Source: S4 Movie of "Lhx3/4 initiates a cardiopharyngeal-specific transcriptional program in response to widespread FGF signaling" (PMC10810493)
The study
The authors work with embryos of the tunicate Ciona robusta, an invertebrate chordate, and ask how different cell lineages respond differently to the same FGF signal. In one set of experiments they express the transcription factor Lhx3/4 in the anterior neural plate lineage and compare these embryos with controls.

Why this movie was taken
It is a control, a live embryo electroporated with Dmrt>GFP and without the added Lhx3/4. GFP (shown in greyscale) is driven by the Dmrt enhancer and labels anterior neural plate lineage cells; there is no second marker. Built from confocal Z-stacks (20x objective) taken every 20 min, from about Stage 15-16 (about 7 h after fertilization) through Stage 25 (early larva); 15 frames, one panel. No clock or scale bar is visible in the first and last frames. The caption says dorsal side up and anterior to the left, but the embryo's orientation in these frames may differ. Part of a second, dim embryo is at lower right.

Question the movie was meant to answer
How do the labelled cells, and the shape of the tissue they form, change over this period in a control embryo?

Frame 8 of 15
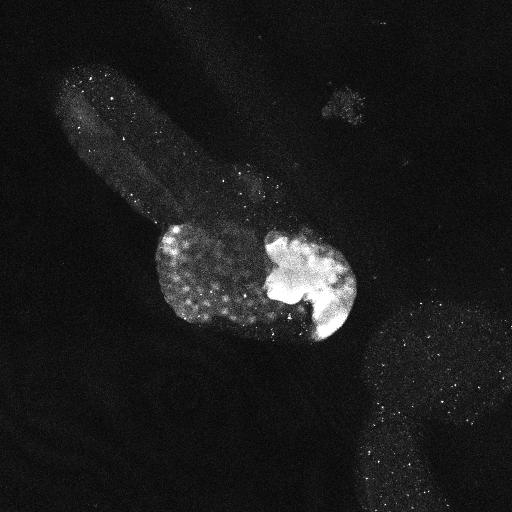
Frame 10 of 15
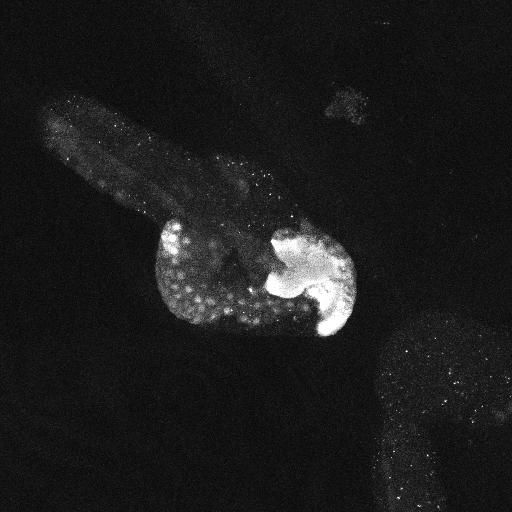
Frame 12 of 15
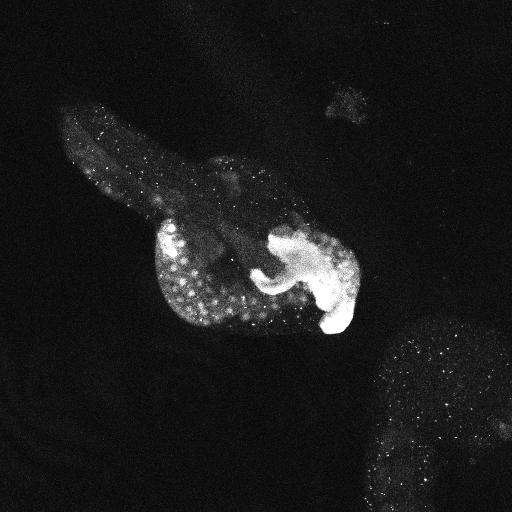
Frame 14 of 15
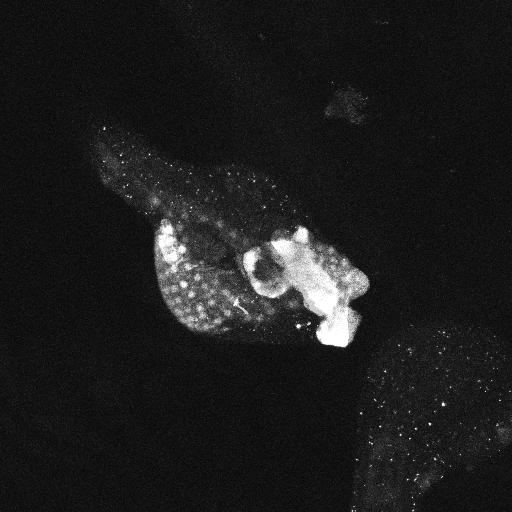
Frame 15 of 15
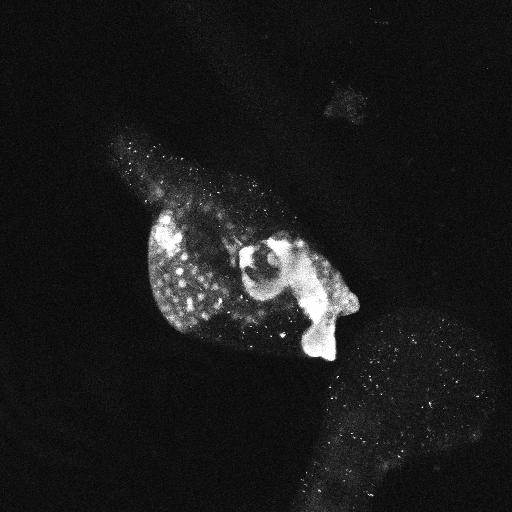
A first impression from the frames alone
One lobe of the brain rudiment thins, lengthens and curls while the other hardly changes. Seen: in frame 10 the two lobes are blunt and similar. One then tapers (11), becomes a slender hook (12), curls (13) and nearly reaches the other lobe (14), while the trunk outline changes little through frame 12. Known: the Ciona sensory vesicle becomes an asymmetric hollow structure. Inference: vesicle walls may form unequally, with one wall stretched around an expanding cavity or its cells intercalating into a thin strip. The curling is progressive over successive 20-min steps, which is hard to obtain from a single tilt.

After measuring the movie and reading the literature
Brain cells wrapping the sea-squirt brain: already described
In one normal sea-squirt embryo, part of the glowing brain tissue really does stretch into a thin curling arm that nearly closes a ring over about 80 minutes, but the paper already describes this as presumed migrating nerve cells encircling the developing brain and marks the same structure with an arrowhead in its figure.

The developing Ciona brain in this control embryo ends at the rear in two labelled lobes. The first reader saw one lobe become a thin curling arm while the other stayed blunt, and proposed that one wall of the hollow brain is stretched around its cavity. The first part is right; the second is not the best explanation, although the test that would settle it (lumen, nuclear or neuronal markers in the original stacks) cannot be run here.

The arm is real in this embryo. In frames 8-10 the lobes are similarly blunt; the lower one is beaked in 11, a hook in 12, a C in 13 and almost a ring in 14-15. Twenty pixels behind its tip it narrows from 23 to 6 px between frames 10 and 14, while the upper lobe stays between 22 and 31 px; the tips close from 47 to 23 px, and other thresholds give the same trend. The trunk barely changes in frames 10-12, when the hook forms, so tilt alone is a poor explanation. It does rotate in 13-15, so the last closure is less certain. The stage is steady and no frame repeats. About a fifth to a quarter of the labelled area is saturated.

An arm appears in 2 of 2 control movies, since S5 also puts one out, but the near-closed ring is seen only in S4. With added Lhx3/4, 0 of 3 embryos form a ring, yet 1 of 3 (S7) grows a slender, slightly curved arm. This goes against my first impression that the arm is absent there. A simple shape score did not separate the groups.

The source paper already reports the event. It says a pair of large cells resembling migratory Eminens-like neurons emerges from the rear of the sensory vesicle at stage 22 and by stage 25 completes a path forming a ring around it, citing this very movie, and that the ring fails to form with Lhx3/4. Fig 5Eiii looks like frame 15 mirrored and rotated, with an arrowhead at the ring, and Fig 5F draws the hook. S4 Fig, also Dmrt>GFP, shows no arm.

What is seen is a free tip advancing around an open space before any ring exists. That it consists of migrating neurons is the authors' presumption. The arm stays attached at its base, so a thinning strip of tissue is not excluded. The earlier migration report, the paper's reference 70, could not be located.

Verdict: confirmed observation, already described and figured; low interest. The measured time course in one embryo is the main addition.

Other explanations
1. The reader's model: one vesicle wall thins around a growing cavity or by intercalation (about 15-20%). For: the strip borders a dark space and stays attached at its base. Against: the space is open in frames 11-13, and a free tip advances before any closed wall exists; the lobes need not be matching walls, since the upper one continues the posterior columns of frames 3-5 (inference). Test needed: lumen or membrane marker in 3D; cannot be run.
2. Tilt or view change only (about 5%). For: orientation changes in 13-15, and S5 tilts. Against: steady trunk in 10-12.
3. Cells already in place becoming visible as GFP builds up (about 5%). Against: the tip moves and the parent lobe narrows at three thresholds.
4. Drift, saturation or repeated frames: not enough to produce it.

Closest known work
PMC10810493 (source, opened): same movie, structure and ring; it names neuron migration, not wall thinning. What is left as new: only the measured arm width and length over 80 min in 1 embryo, and the arm without a ring in 1 Lhx3/4 embryo (S7), which I did not find described in the passages read.
Its reference 70, cited for the migration of Eminens-like neurons, could not be identified: the reference list is not in the text served and searches did not find it.
PMC5140270 (larval connectome, passages opened): lists Eminens neurons as a class; no migration passage found.
PMC8450388 (sensory organ review, passages opened): pigment precursor migration and intercalation; different cells.
PMC8276506 (left-right brain asymmetry, passages opened): no arm or ring in the passages returned.

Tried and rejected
Drift, repeated frames and saturation as causes; tilt as sole cause. An opening-based score finds the arm in S4 and S5 but also ragged edges in Lhx3/4 embryos and edges in S5 frames 8-9, so it is not specific and was not used to claim absence. My first-draft claim that no smooth arm appears in the three Lhx3/4 movies was wrong: viewing S7 closely shows one. Left-right asymmetry was set aside because the authors draw this stage in side view. Searches for the original migration report failed.

